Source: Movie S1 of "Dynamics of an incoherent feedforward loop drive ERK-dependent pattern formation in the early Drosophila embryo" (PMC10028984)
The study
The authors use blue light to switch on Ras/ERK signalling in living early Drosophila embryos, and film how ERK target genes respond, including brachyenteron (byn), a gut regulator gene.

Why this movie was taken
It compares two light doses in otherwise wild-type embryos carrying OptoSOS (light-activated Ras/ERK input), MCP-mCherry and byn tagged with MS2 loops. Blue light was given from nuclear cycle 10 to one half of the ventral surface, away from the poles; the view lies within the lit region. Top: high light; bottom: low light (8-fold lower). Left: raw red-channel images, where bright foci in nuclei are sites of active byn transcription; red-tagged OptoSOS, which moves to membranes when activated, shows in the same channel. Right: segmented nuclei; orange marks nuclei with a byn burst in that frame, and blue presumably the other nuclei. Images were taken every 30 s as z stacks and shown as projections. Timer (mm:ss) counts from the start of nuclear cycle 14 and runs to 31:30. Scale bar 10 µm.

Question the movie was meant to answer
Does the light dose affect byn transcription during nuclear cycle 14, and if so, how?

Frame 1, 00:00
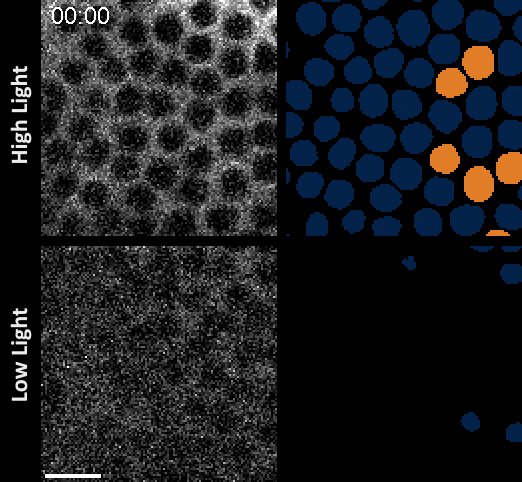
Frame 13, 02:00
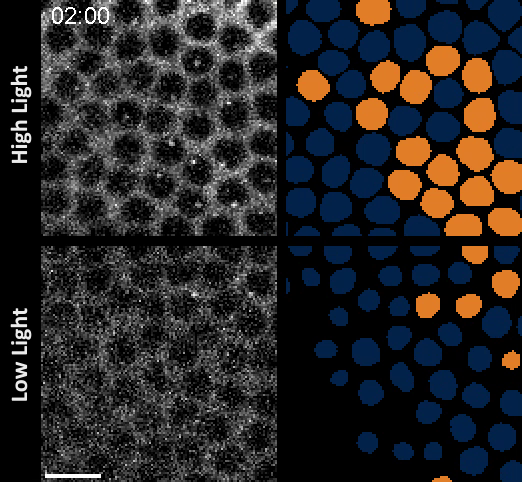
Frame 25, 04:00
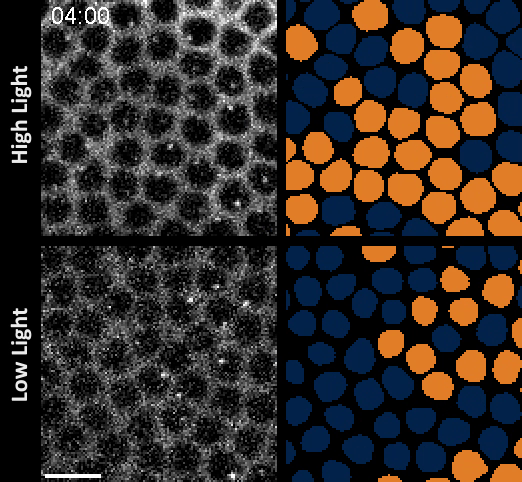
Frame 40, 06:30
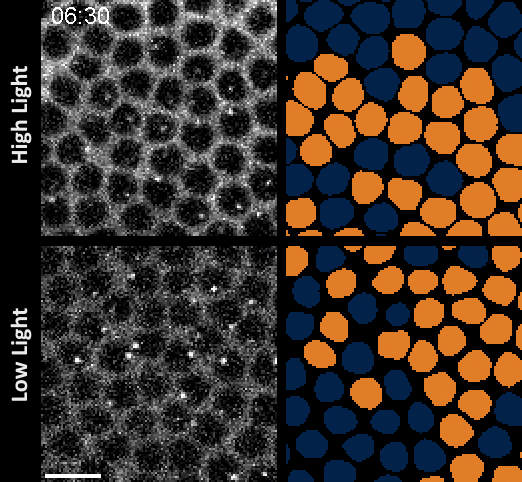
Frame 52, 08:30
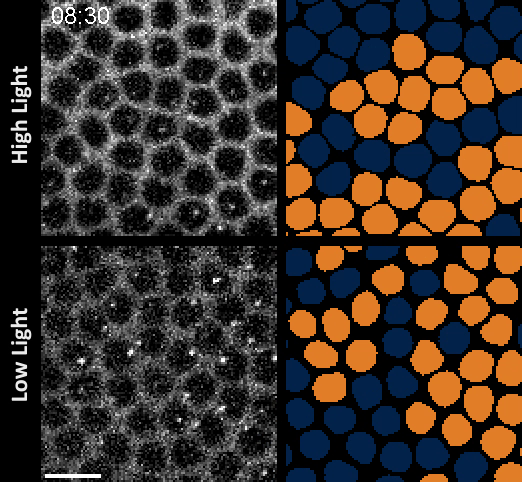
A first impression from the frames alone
Light dose sets how long byn stays on: strong Ras input gives a transient pulse, weak input sustained bursting. Seen: the strongly driven embryo reaches about 30 scored nuclei by 04:00, falls from about 09:00, has about 8 at 12:30 and none from 21:30 apart from one doubtful single-frame call. The weakly driven embryo reaches about 35 and still has about 24 at 31:30. More input to an activating pathway therefore produces less total byn activity time. A simple activation threshold predicts that higher dose gives equal or longer firing. Inference: strong ERK also engages a slower inhibitory arm (an incoherent feedforward repressor such as Huckebein, or pathway feedback), so the gene reads dose as duration. Low-light nuclei firing at the same age argue against a general cycle 14 shutdown.

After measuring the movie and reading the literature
Stronger signal makes gut gene switch off sooner
In the two fly embryos filmed here, strong artificial Ras/ERK signalling turns the gut gene brachyenteron on only briefly (0 of 42 tracked nuclei firing at or after 25 min), while eight-fold weaker signalling keeps it firing (32 of 36); this is real, and it is the headline result of the paper the movie comes from.

Brachyenteron (byn), a gut regulator gene, responds to the amount of Ras/ERK signalling by changing how long it stays on. None of 42 tracked nuclei in the strongly lit embryo is scored as firing at or after 25 min, against 32 of 36 in the embryo given eight-fold less light; median last bursts are 11.5 and 30.5 min. These are two embryos, so replication must come from the paper (Fig 1F, four embryos per dose). Movie S5's lit half cannot serve, because image matching shows it is the same high-light embryo turned by 90 degrees.

The difference is in the raw images too. The fraction of nuclei with a bright spot falls from about 0.4 to about 0.05 under high light and stays near 0.3 late under low light; raw excess signal per nucleus is 202 against 462 grey-min. Several measurements narrow the claim. Raw-only on-times differ less than the manual scores (5.5 against 8.3 min at one threshold, 3.0 against 6.2 at a stricter one). Late low-light bursts are dim: 38% of scored nuclei pass my threshold, though only 5% of unscored ones do. Bright synthetic spots are recovered 94% of the time in late high-light nuclei, dim ones only 24%, so faint residual firing is not excluded. A mask flash at 08:00 and a clock offset of a few minutes do not change the result.

Less total byn output is seen per nucleus in this field only: across the viewing region high light makes about twice as many nuclei burst (Fig S1A).

Contrasting cases argue against an early, age-driven shutdown. Unlit neighbours in the same embryo fire longer, 44/85 at 15 min, although only 5/88 at 31.5 min. Nuclei given high light only until cycle 13 fire on, 32/34 at or after 25 min.

The movie shows byn timing; the cause is not seen in it. The authors provide the mechanism the first reader guessed: tll fast at both doses, hkb later and dose-dependent, Hkb protein appearing between 10 and 25 min, and byn prolonged by shorter light. Hkb's necessity was not tested genetically in what I read, hkb fires in 4/7 low-light embryos, and ERK feedback may contribute.

The finding is Figure 1's title and part of the abstract: confirmed, not new. A gradient of shut-off inside the lit half (Spearman -0.46) is one embryo, confounded, and largely visible in Fig S4B.

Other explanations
1. ERK input lost, or MCP undetectable, after about 9 min of high light. Against: OptoSOS stays on membranes to the end; bright synthetic spots are recovered 94%. For: dim spots are not (24%), and ERK was not filmed over time here. 5%.
2. Feedback desensitising ERK or its targets under strong light. For: tll and hkb both fade after 15 min (Fig S2C-D). Against: they fade at both doses; removing light at NC13 prolongs byn. 12% as a main cause; may contribute.
3. General NC14 shutdown or clock mismatch. Against: low-light, S3 and same-embryo unlit nuclei of the same age fire; the offset is only minutes. For: the unlit half also falls to 5/88 by 31.5 min, so byn does wane with age even there. 2% as the cause of the early shut-off.
4. Blue-light damage. Against: S3 had the same intensity until NC13 and fires. It had no NC14 light, so continued exposure is not excluded directly. 2%.
5. Scoring artefact. Masks are manual and more generous than my detector in low light, but on/off masks track raw brightness (AUC 0.69-0.75 low, 0.81-0.96 high) and the late raw difference remains. Under 2%.

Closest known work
Nearest opened: PMC10028984 (the source): same result, replicated, same incoherent feedforward explanation; nothing in the finding is left as new. PMC13252119 (opened at matching passages): later optogenetic ERK-dose work where low doses sustain Abd-B; cites byn as initially broad and then refining; different gene. PMC10482391 (Development version of the source): tried, not in the open collection. PMC5791662 (search abstract only): Nodal/Fgf/Dusp4 incoherent feedforward in zebrafish; same logic, different system. Keenan et al. 2022 (not opened; as cited by the source): transient byn at the pole, sustained further in, under the natural gradient.

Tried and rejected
Loss of detection under bright membranes: rejected for bright spots only. Clock mismatch: real, too small. All-orange masks at 08:00: not matched in raw spots, treated as a glitch. Movie S5 as a replicate: rejected, same embryo. 'Less total byn activity' for the whole region: narrowed to per nucleus in this field. Movies S2 and S4 show tll and hkb; sampled frames only. Five literature searches found no independent report of the dose effect.

